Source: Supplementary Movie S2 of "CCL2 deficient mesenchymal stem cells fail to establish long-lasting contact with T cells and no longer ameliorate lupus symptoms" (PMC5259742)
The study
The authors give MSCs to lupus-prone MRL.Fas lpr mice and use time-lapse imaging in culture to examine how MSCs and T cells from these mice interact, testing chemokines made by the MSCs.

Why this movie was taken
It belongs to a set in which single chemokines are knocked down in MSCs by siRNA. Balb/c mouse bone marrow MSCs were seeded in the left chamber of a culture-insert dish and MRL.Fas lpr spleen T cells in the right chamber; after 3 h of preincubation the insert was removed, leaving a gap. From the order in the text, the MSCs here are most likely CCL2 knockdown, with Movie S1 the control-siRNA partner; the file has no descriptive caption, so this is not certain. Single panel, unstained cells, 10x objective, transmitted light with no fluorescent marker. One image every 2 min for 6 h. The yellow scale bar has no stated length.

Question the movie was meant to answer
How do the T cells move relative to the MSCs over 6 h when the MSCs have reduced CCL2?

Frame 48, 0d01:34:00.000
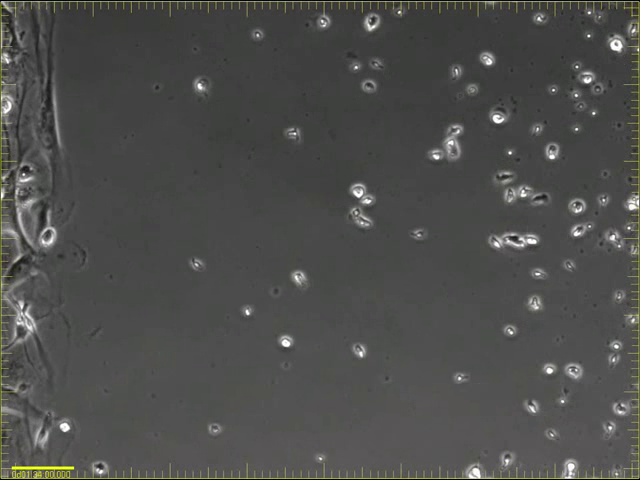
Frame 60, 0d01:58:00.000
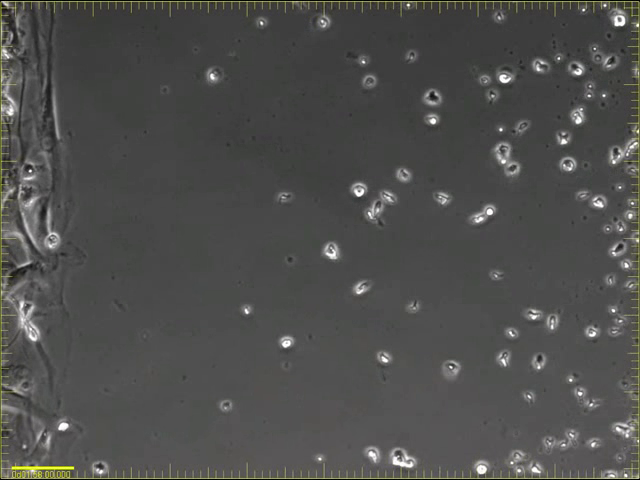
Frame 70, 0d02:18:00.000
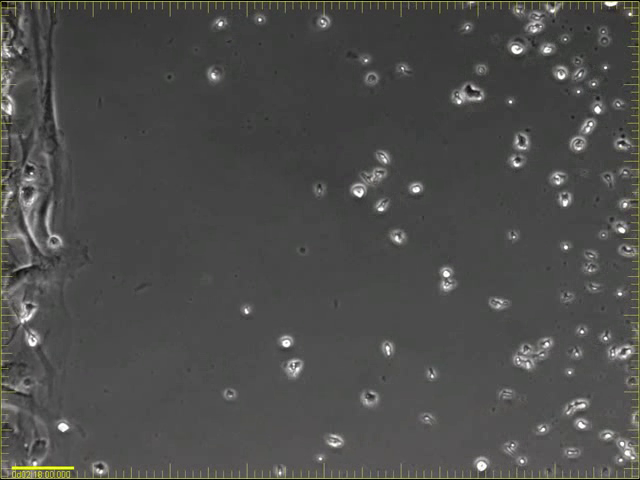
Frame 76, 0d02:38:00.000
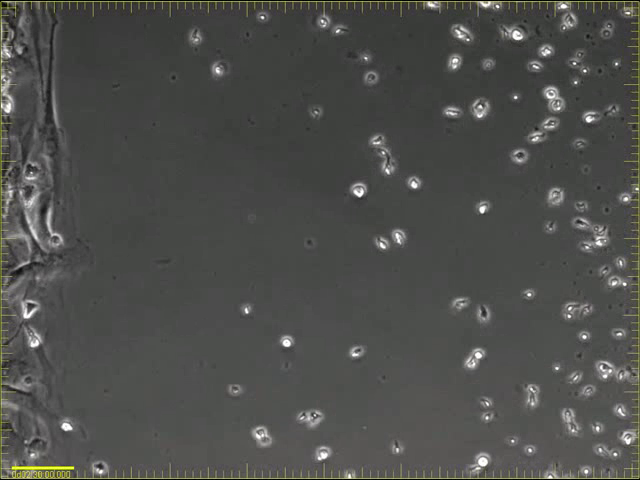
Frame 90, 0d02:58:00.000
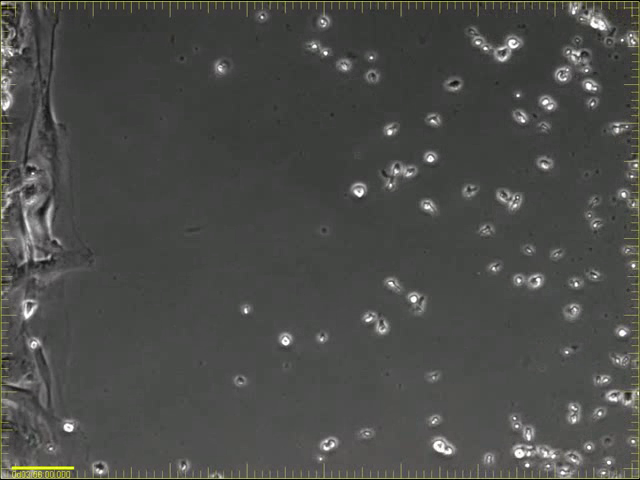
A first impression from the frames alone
A free-floating rod acts as a built-in tracer of an hours-long drift from the MSC side toward the T-cell side. Seen: a thin dark rod leaves the MSC side and travels obliquely across the gap toward the T cells and the upper edge. Its tilt changes between frames and its progress slows late. Two round cells in the gap creep the same general way, more slowly, and also decelerate after roughly the middle of the movie. Firmly stuck bright cells do not move, so stage drift is not the cause. Inference: there is weak near-surface flow or convection, with round cells partly tethered. This matters because soluble chemokine would also be carried and its gradient reshaped, and passive drift would add an outward component to T-cell tracks. Rod and cells are assumed to keep their identity between sampled frames.

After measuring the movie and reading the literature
Floating debris reveals fluid drift across culture gap
A tumbling rod and dozens of small specks in one culture dish creep from the stem-cell side towards the T-cell side and the top edge, which suggests that the liquid near the floor was not still while T-cell attraction was being tested.

Two limits come first: no drift-corrected T-cell tracks could be made, and there is no cell-free or bead control, so what drives the motion and what it does to the assay are untested.

T cells on the right were filmed for 6 h opposite stem cells on the left that probably lack CCL2. The first reader saw a dark rod leave the stem-cell side and cross the gap, and took it as a tracer of slow liquid flow. That core holds.

The rod is one object from frame 42 to about 140. It moves right and up at about 2.9 px per 2 min (roughly 1.9 um/min, scale borrowed from sister movies), nearly ballistically, while its axis turns. Stuck cells stay put. Other debris agrees: 53 of 53 non-rod speck fragments move up and 43 of 53 right, roughly 43 groups after merging broken tracks. Far from bright cells the heading is clearest, 45 of 45 up and 41 of 45 right, so T cells are not needed to move the debris. Close to cells the rightward part disappears (7 of 13), and late in the movie it is weak (1 of 4).

The claimed common slowing fails. The upper round cell stops near frame 115-120, the lower slows gradually, and the rod keeps full speed to about 145 before meeting T cells. Sticking, or crawling, of two cells is as good an account as drag.

Passive carriage by liquid is the best reading of the debris in this movie (80%). Of five other movies, two share the heading weakly (S4 18 of 20 right but mostly near cells; S6 5 of 5 right), S3 goes up without net sideways drift, S1 mostly left (11 of 13), and S5 cannot be judged. Heading against outcome is therefore only a hint, with counter-evidence in S1's first 25 frames and in S3.

Bright cells in the S2 gap have an outward bias early that reverses late. For chemokine, near-floor drift gives an estimated Peclet of 0.15, too small to matter much (inference).

The paper reports no drift in its text, gap-assay figures or supplement; its transwells support the CCL2 conclusion independently. Unwanted flow is a known hazard, and PMC3118187 plugs its chamber to prevent it. What remains is one measured example in an open insert dish: useful quality control, not new biology.

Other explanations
Stage drift: against, stuck cells fixed; <2%. Several rods mistaken for one: gap while end-on near 78-83; against, constant velocity and no second rod noticed in the S2 gap; 3%. Brownian motion alone: against, exponent 1.9 and 53/53 up; <2%. Self-propelled microbe: against, heading unrelated to rod axis and shared with specks; 3%. Dragging or pushing by T cells: real locally (sideways component gone near cells in S2; 0/11 right near cells in S3; rod touched late), but 41/45 far specks in S2 still move right; 10% as the main cause, and a live alternative for S1 and S4, where most tracks are near cells. Round cells crawling on their own: not excluded for those 2 cells; 35%.

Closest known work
Nearest opened: PMC3118187 (passages), u-Slide Chemotaxis: chamber plugged to prevent flow from evaporation; bubbles expanding with temperature induce flow that disturbs gradients. Same: unintended flow as a hazard to chemotaxis assays. Differs: sealed slide, no open insert gap, no debris tracers. PMC7231302 (passages): flow-free chambers for Jurkat cells because flow shifts soluble factors and adds shear; differs in imposed device flow. Not opened: PMC8033042, PMC10562802, PMC3001854. What is left as new: one measured example, from debris, in an open MSC/T-cell gap dish. Four searches only.

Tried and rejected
Strict rod tracker lost the rod end-on, replaced by a predictive one; after about 145 read by eye. Image correlation: peaks z 2-5, sideways shift in S2 falling to 0, S5 pointing left; too weak to use but reported as contrary. Stuck-cell centroids at wrong coordinates discarded. Long T-cell tracks too few (1-13 per movie) for drift correction. S1 single-speck tracks mostly fragmentary; its rod moves about 21 px left, then stalls. Earlier wording that the round cells and rod slow together was tested and dropped.

